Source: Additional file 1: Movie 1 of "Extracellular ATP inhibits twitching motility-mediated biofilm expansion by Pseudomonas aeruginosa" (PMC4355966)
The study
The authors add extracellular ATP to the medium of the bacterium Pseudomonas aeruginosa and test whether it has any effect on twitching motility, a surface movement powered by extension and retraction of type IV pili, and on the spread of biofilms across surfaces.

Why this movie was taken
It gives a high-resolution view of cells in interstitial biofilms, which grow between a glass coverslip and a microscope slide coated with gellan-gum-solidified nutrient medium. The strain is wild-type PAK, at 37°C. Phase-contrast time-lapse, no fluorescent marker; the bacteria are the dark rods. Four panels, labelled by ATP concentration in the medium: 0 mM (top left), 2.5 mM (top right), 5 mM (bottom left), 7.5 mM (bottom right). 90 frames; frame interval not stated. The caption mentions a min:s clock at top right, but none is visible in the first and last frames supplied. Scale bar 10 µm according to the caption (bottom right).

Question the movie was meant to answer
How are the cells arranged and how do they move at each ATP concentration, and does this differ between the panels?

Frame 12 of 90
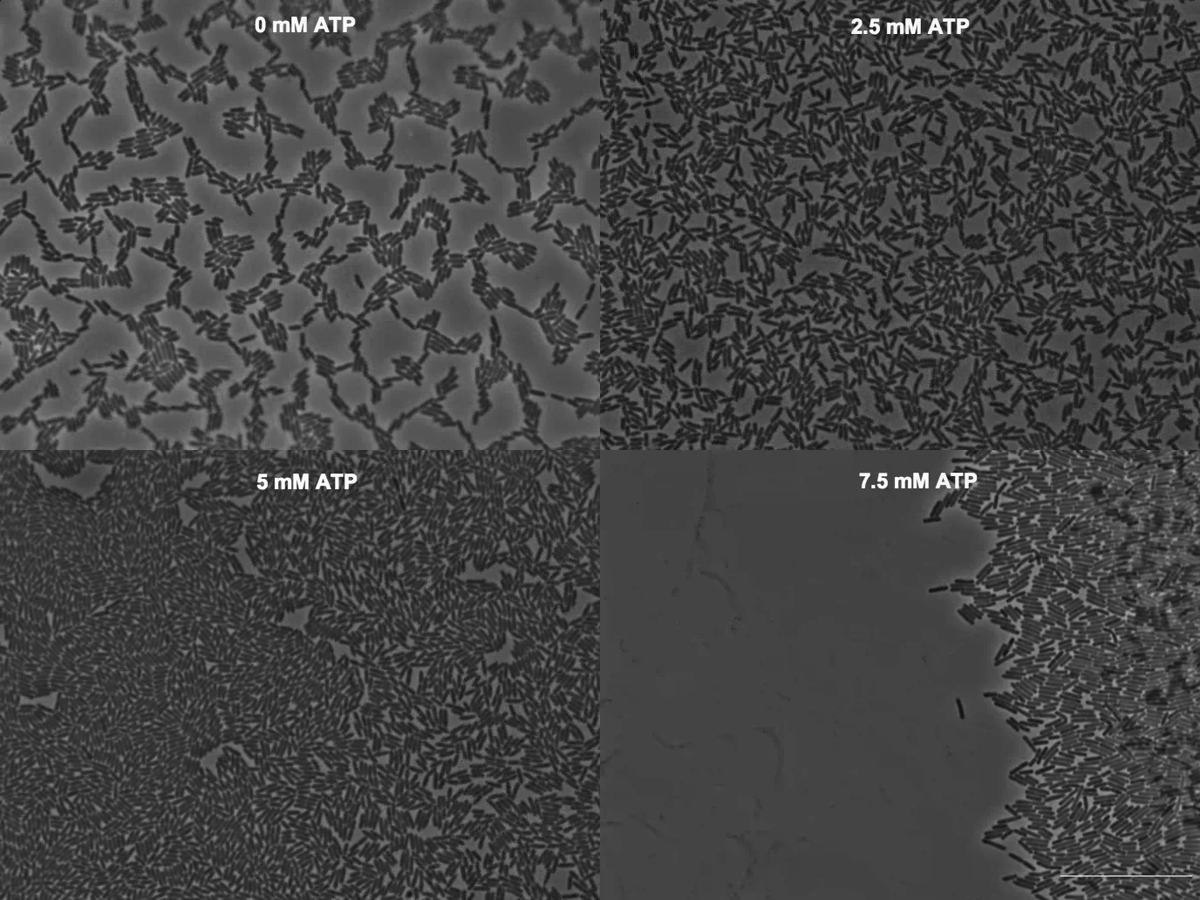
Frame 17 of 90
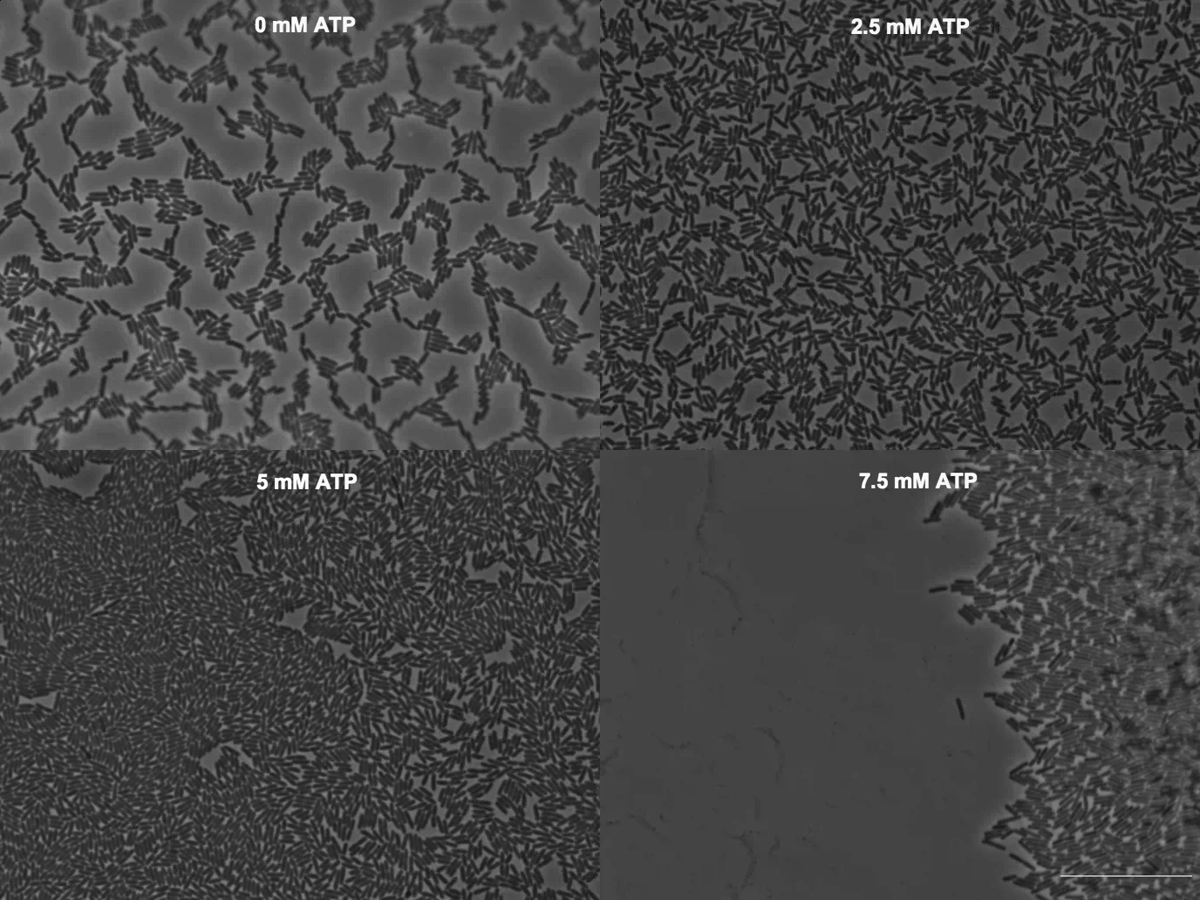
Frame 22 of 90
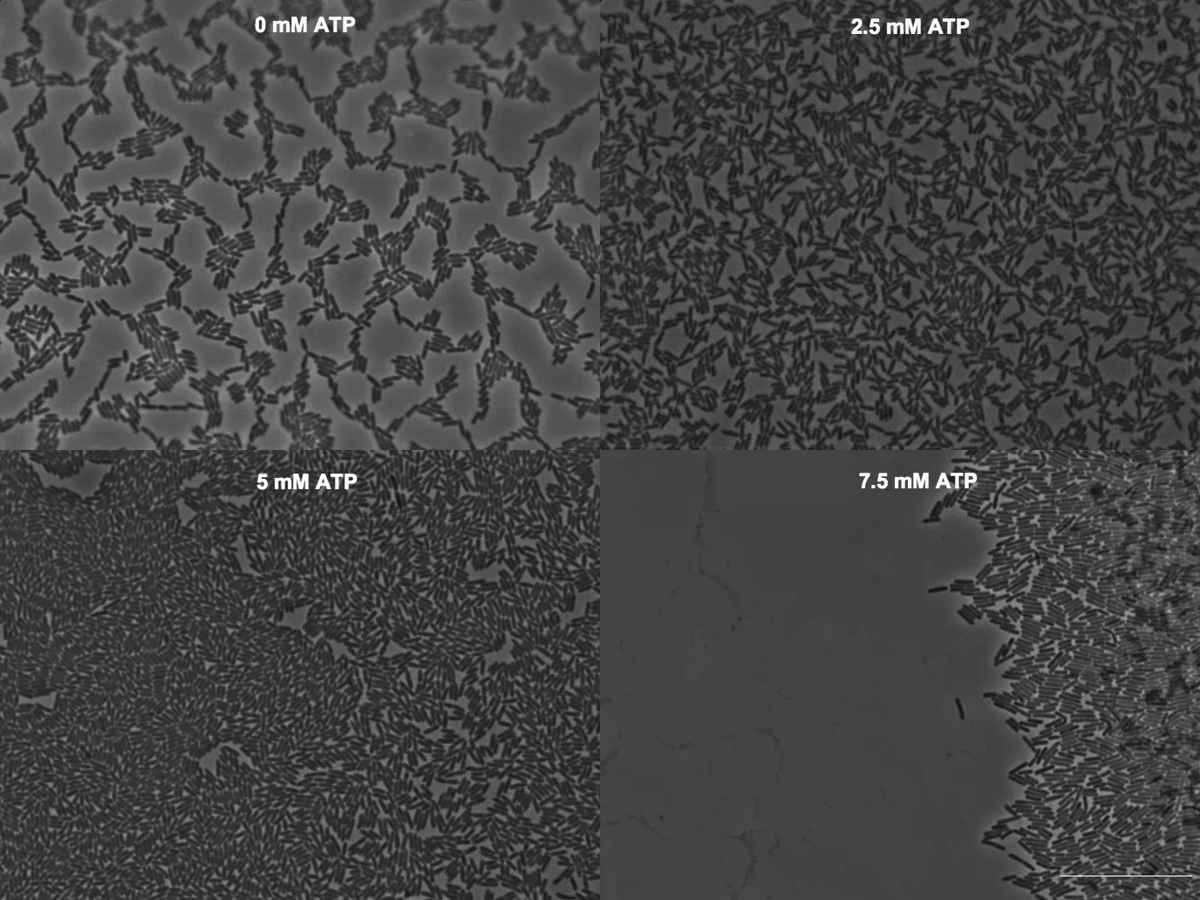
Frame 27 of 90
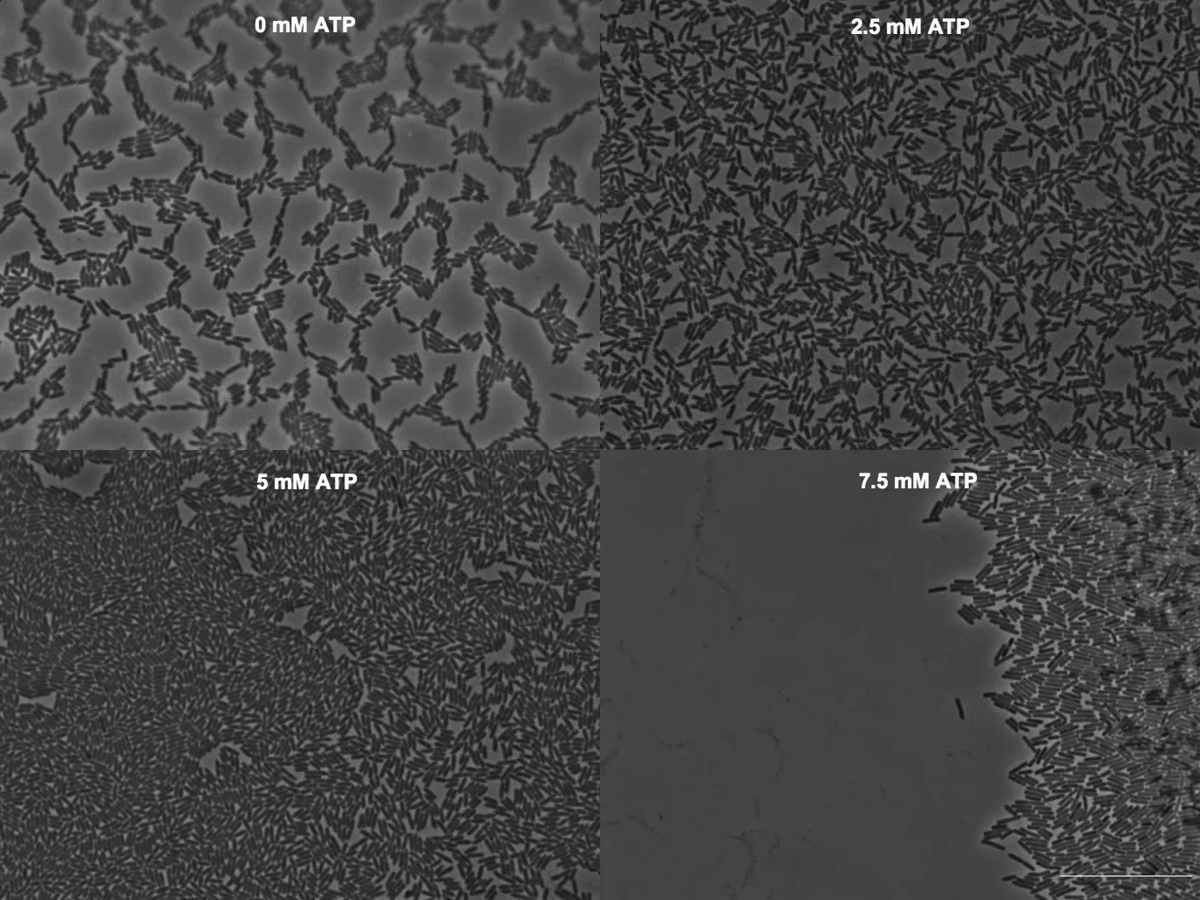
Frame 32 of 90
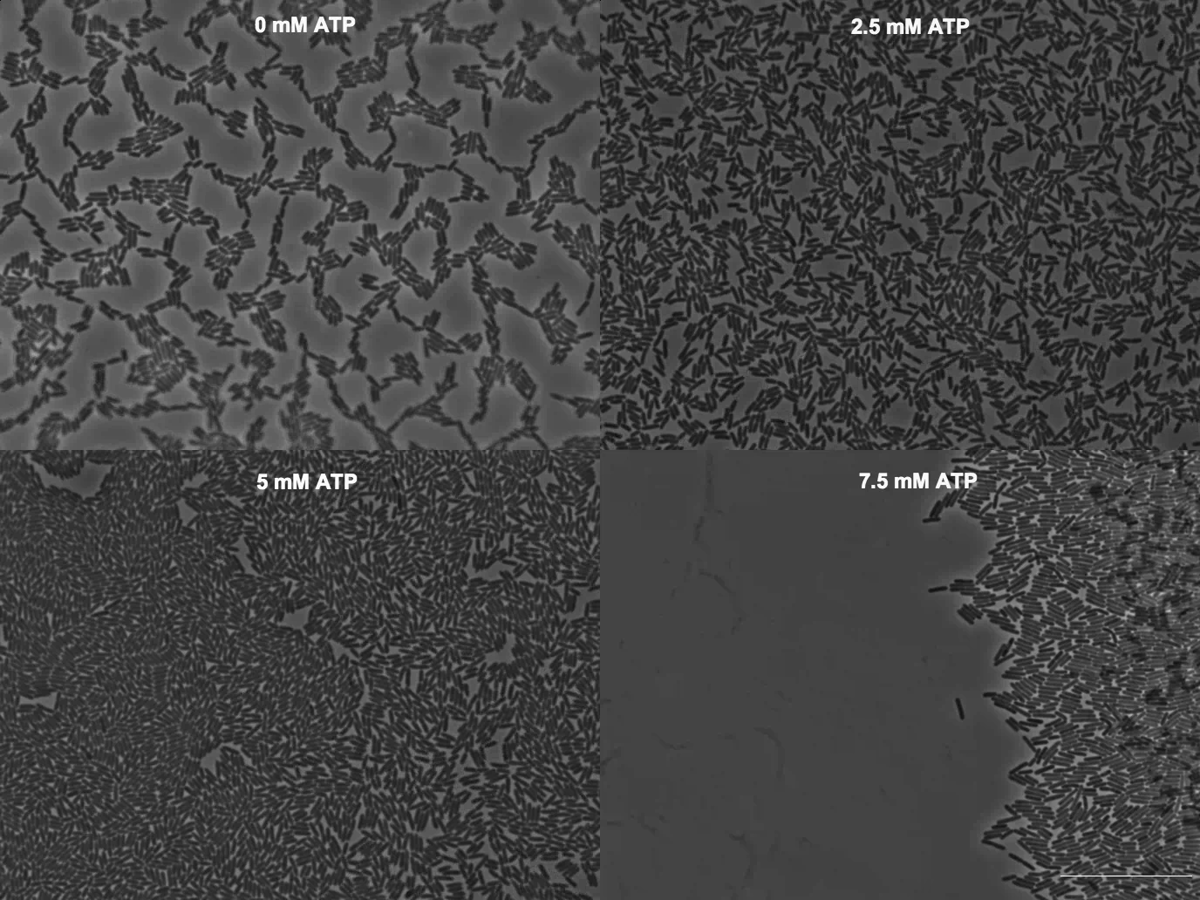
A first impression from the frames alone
A radial patch stays in one place while the rods that form it are replaced. The frames show a fan-like or radial group of close-packed rods at nearly the same site from about frame 12 to the end, clearest around frames 34-37, 46-49, 69-76 and 84-90. Individual rods inside it change about as often as those outside. Its orientation turns by roughly 30 degrees late on without the patch dispersing. A chance cluster among cells that mix this fast should dissolve within a few frames. Possible causes, all inferred: an orientational defect of an active nematic pinned by the surface; a dip or bump in the gel that catches and turns incoming rods; local matrix or extracellular DNA; or a local chemical source. In other interstitial biofilms cells follow furrows in the gel, so a surface imprint is plausible. It was not imaged here.

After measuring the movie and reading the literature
A crowded patch lasts; cell replacement not shown
A tightly packed patch of bacteria does stay in one place through the whole movie, but it is one of several such places, some of its cells stay there too, and slow mixing could explain it without a special anchor in the surface.

In the 2.5 mM ATP panel, twitching Pseudomonas rods form a crowded sheet one cell thick. The first reader saw a fan of packed rods that stays put while its members are replaced, and suggested that something in the surface holds it.

First, what is not settled: most rods could not be followed for the whole movie, and no gel surface or matrix was imaged. The cause is therefore inferred.

The patch is real. It is visible from frame 1, among the densest places in the panel (99.4th percentile), and in the top tenth for density in 65-75 of 90 frames depending on the exact centre. Shuffled frames never build such density. It is one of several: three other bright-gapped sites last almost as long. Its axis turns by up to about 30 degrees late on, and no stable topological defect sits there.

Replacement is not shown. The fine pattern changes slightly faster than in the field, but rods sliding in place also change it. Followed forwards and backwards over 20 frames, 60 of 87 rods could be verified and 56 of the 60 were still inside. From frame 12, 5 of 20 were verified to frame 90, near where they began; the other 15 are unknown. None of 20 passed when frame order was shuffled. So a minority on the right side certainly stays, and exchange on the left is possible.

A chance cluster need not dissolve in a few frames, because cell number evens out only as fast as cells travel. Independent random walkers at this density, with D of 2-3 px2 per frame, give a density-map correlation of 0.31-0.40 at 80 frames (0.36 observed) and 21-31 long-lived windows (26 observed). Against this, the tracked value is lower, about 0.4, and that value predicts far too much persistence. The model also lacks rod shape and crowding. It shows that pinning is not required, not that pinning is absent.

Three measurements leave room for a trap: gaps are brighter than density predicts, tracked rods move less than in two control discs, and a dark object and some rods at the upper right barely move.

The paper says only that cells at this dose move without coordination and lose the lattice. Dense clusters with caged rods are known from twitching simulations, and patchy arrest from packed motile bacteria. I judge this most likely ordinary slow crowding. Movie 2 has no matching condition.

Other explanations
(1) Gel dip or bump (about 18%). For: gaps are brighter than coverage predicts, residual z 2.4; rods tracked there move less; this assay forms furrows (PMC5253354). Against: dense gaps are bright anyway from phase halos (r 0.68), and similar sites are scattered over the panel. Untested: no topography. (2) Rods or debris stuck at the upper/right rim, by matrix or DNA (about 15%). For: a dark object near (997,307) and long-lived upper-right rods persist; 5 verified long stayers lie on the right side; static-dark fraction 0.176 in frames 1-30 against field 0.103. Against: it falls to 0.12 against 0.10 later; no stain. May combine with the main explanation. (3) Pinned nematic defect (about 3%): no stable winding. (4) Local chemical source (about 2%): untested. (5) Artefact (about 2%): no duplicated frames in this panel; blurred frames are few and the patch is seen on both sides of them.

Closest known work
Nearest: PMC7330051, passages opened: simulated twitching rods form dense clusters with aligned domains, mostly caged by neighbours, beside dilute areas. Same: dense/dilute coexistence and caging from crowding. Differs: simulation, no ATP, no single site followed. PMC11238424, passages opened: dense motile E. coli show heterogeneous arrest, cage effects and aligned microdomains. Differs: swimmers, higher packing, no gel. PMC5253354, passages opened: Pseudomonas follows furrows in interstitial biofilms; furrow depth ~0.2 um cited. Differs: trails, not isolated patches. Gloag 2013 is cited there; not found in search or opened. Left as new: only the example itself, long-lived dense sites in one ATP-treated twitching panel.

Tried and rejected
First rod segmentation caught only fragments; replaced. Nearest-neighbour linking lost 88% of patch rods by 20 frames, so 'lost' was not read as 'left'. Pixel decorrelation alone rejected as evidence of replacement. The per-frame shuffle null proves persistence but erases all memory, so a random-walk null was added. Defect charge tested, not stable. Template tracking ran in only 2 of 4 planned control discs, and chained tracking to frame 90 had no control disc. My first draft title said the patch persists because its cells stay; 5 of 20 verified does not carry that, so it was narrowed.

